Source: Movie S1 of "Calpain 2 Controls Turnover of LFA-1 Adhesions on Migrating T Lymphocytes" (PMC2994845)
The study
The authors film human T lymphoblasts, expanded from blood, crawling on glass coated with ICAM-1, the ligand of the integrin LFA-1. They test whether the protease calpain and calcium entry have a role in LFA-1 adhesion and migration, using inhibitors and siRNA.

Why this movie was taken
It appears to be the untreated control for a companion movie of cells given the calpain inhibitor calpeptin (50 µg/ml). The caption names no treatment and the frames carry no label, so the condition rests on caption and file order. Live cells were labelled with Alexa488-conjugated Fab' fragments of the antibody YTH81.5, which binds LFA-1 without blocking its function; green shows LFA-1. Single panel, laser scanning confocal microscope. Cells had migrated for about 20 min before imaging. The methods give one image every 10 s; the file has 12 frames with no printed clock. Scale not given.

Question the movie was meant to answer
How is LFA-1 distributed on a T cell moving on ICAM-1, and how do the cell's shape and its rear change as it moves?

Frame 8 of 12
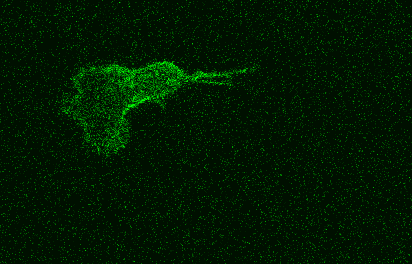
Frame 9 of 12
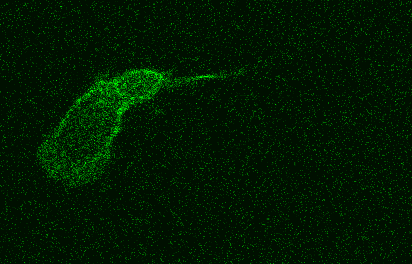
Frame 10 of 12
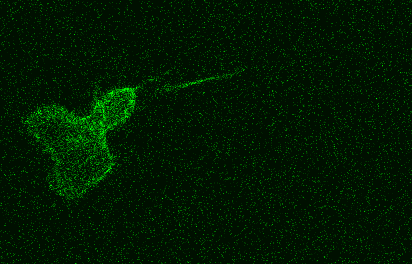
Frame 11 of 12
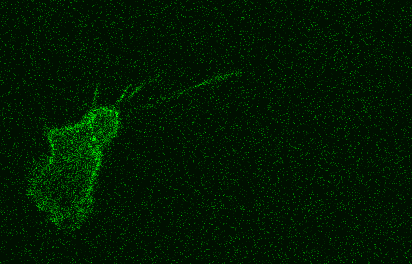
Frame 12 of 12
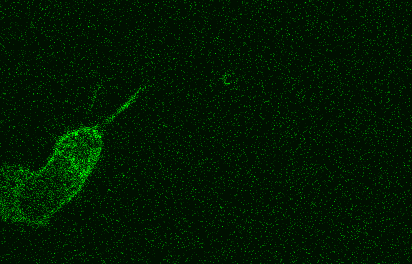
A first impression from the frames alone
The fibre ends as a small C-shaped remnant that lies inward of its old tip and seems to hold only part of its label. Seen: a long fibre in frame 11 is replaced one frame later by a tiny isolated curl. The curl is clearly closer to the cell than the former far end, near the outer part of the fibre's old path, and it looks too small and dim to contain all the label the fibre had. Inference: simple recoil of the whole fibre to its visible tip does not fit well. The tip may have let go as the fibre broke, the true anchor may lie inward of the tip, or the break may have been near the anchor with most of the membrane recoiling to the cell. The open-ring outline could be a coiled tube or a small membrane vesicle seen in section, similar to the membrane bodies other migrating cells leave on retraction fibres. It could mean that rear release costs the cell some LFA-1-bearing membrane. It is visible in one frame only.

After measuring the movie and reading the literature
A lost tail fibre leaves a small curl
In one untreated crawling T cell, a long rear fibre disappeared between two frames and left a small C-shaped speck holding roughly a third of its visible adhesion-protein label; of four clearly measurable fibre losses in two films, two left such a speck and two left none.

A T cell crawling on ICAM-1 must let go of its rear. Breakage, anchoring and recoil cannot be tested here: there is one optical plane every 10 s, no membrane dye, and the film ends one frame after the event. What follows separates what is seen from what is guessed.

Seen, in one control cell and one event: a long LFA-1-bearing fibre in frame 11 is missing in frame 12, and a small open C lies in its place. It is about 14 SD above background and the only compact isolated object of that strength in the film. It sits about 17 px inward of the old tip, and the path between it and the cell is empty. It has 0.32 +/- 0.025 of the fibre's label, or 0.26-0.40 depending on aperture. Most background pixels sit at the display floor, so dim label is undercounted and the true share may be lower. The first reader's observation is confirmed; the C outline itself rests on few pixels.

How general is it? Of four isolated strand losses that I could measure in the two films, two left a compact remnant and two did not. The second remnant, in the calpeptin film, held 0.36 of its strand and was gone one frame later. So the outcome is not obligatory, and the one remnant that can be followed did not last in the focal plane. That counts against a lasting vesicle, though vesicle and out-of-focus readings remain open.

My preferred reading, about 55%, is that the strained fibre gave way and its outer part collapsed onto a contact inward of the tip. Its label matches that of the fibre's last 20-25 px. Strands at the cell rear brighten by 5,200 units in the same interval, which would fit partial recoil, but other strands change by similar amounts without such an event, so I do not use it as proof.

The source paper reports LFA-1 shedding and rupture of rear links in calpain-inhibited cells, and efficient detachment in controls. Fig 2B shows this same control cell only to 90 s, with the fibre intact; Figs 3-5 do not show this experiment. The nearest other paper opened describes detached uropod trails in neutrophils. What is left as new is small: one control cell in which a lost fibre left a measurable speck of LFA-1. Cause and mechanism are untested.

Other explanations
(1) Missing label is only out of the optical plane, or the whole fibre floats or coils partly in view (about 30%). For: single-plane film, S2 remnant vanishes within one frame. Against: none decisive. (2) Vesicle or migrasome-like body on the substrate (about 10%). For: hollow ring. Against: ring open, no swelling there in frames 10-11, S2 remnant does not last. Untested without membrane dye. (3) Noise or unrelated debris (under 5%). Against: z 14, only such object in the film, on the old path, appears as the fibre goes. (4) The C outline as scan distortion of a moving speck (about 35%); affects shape only, not existence or label. (5) Whole fibre slid back to the cell leaving nothing: contradicted for this event by the isolated object, but fits the 2 of 4 losses with no remnant.

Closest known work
Nearest: PMC2994845 (source, opened): same cells, label and surface; LFA-1 shed on rupture of rear links, reported for calpain inhibition and as lasting trails. Left as new: one control-cell fibre leaving one compact remnant, with a measured share of label. PMC7806483 (opened): neutrophil uropods elongate by integrin adhesion and detach as vesicle trails; same kind of event, different cell, larger pieces. PMC13694715 (opened): neutrophil tethers and deposited fragments on vessel walls, more after GPR84 loss. PMC9950420 (opened): swellings on membrane tubes survive tube rupture; bears on the vesicle rival. PMC3372505 (opened): failed T-cell uropod detachment on ICAM-1; passages read mention no remnant. Migrasome papers PMC12887596, PMC10397319, PMC11473597: search openings only.

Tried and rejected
Noise: rejected. A rule that every lost fibre leaves a remnant: rejected, 2 of 4. Recoil proved by label gain on rear strands: rejected as proof, since other strands vary by similar amounts. A precise one-third: weakened, range 0.26-0.40 and clipped display. Lasting deposit: the only remnant that can be followed (S2) is gone a frame later. The same detector in S2 marks many fibre pieces, some short stubs on the path of old fibres that stay for frames (x 209, y 128), so it cannot count remnants there without judging by eye. Lower S1 fibre of frame 8 was too faint and crowded to score. S2 frames 11-18 not used as independent data. Literature search (nine queries) found no T-cell report of a fibre collapsing to a curl; this is not proof of absence.

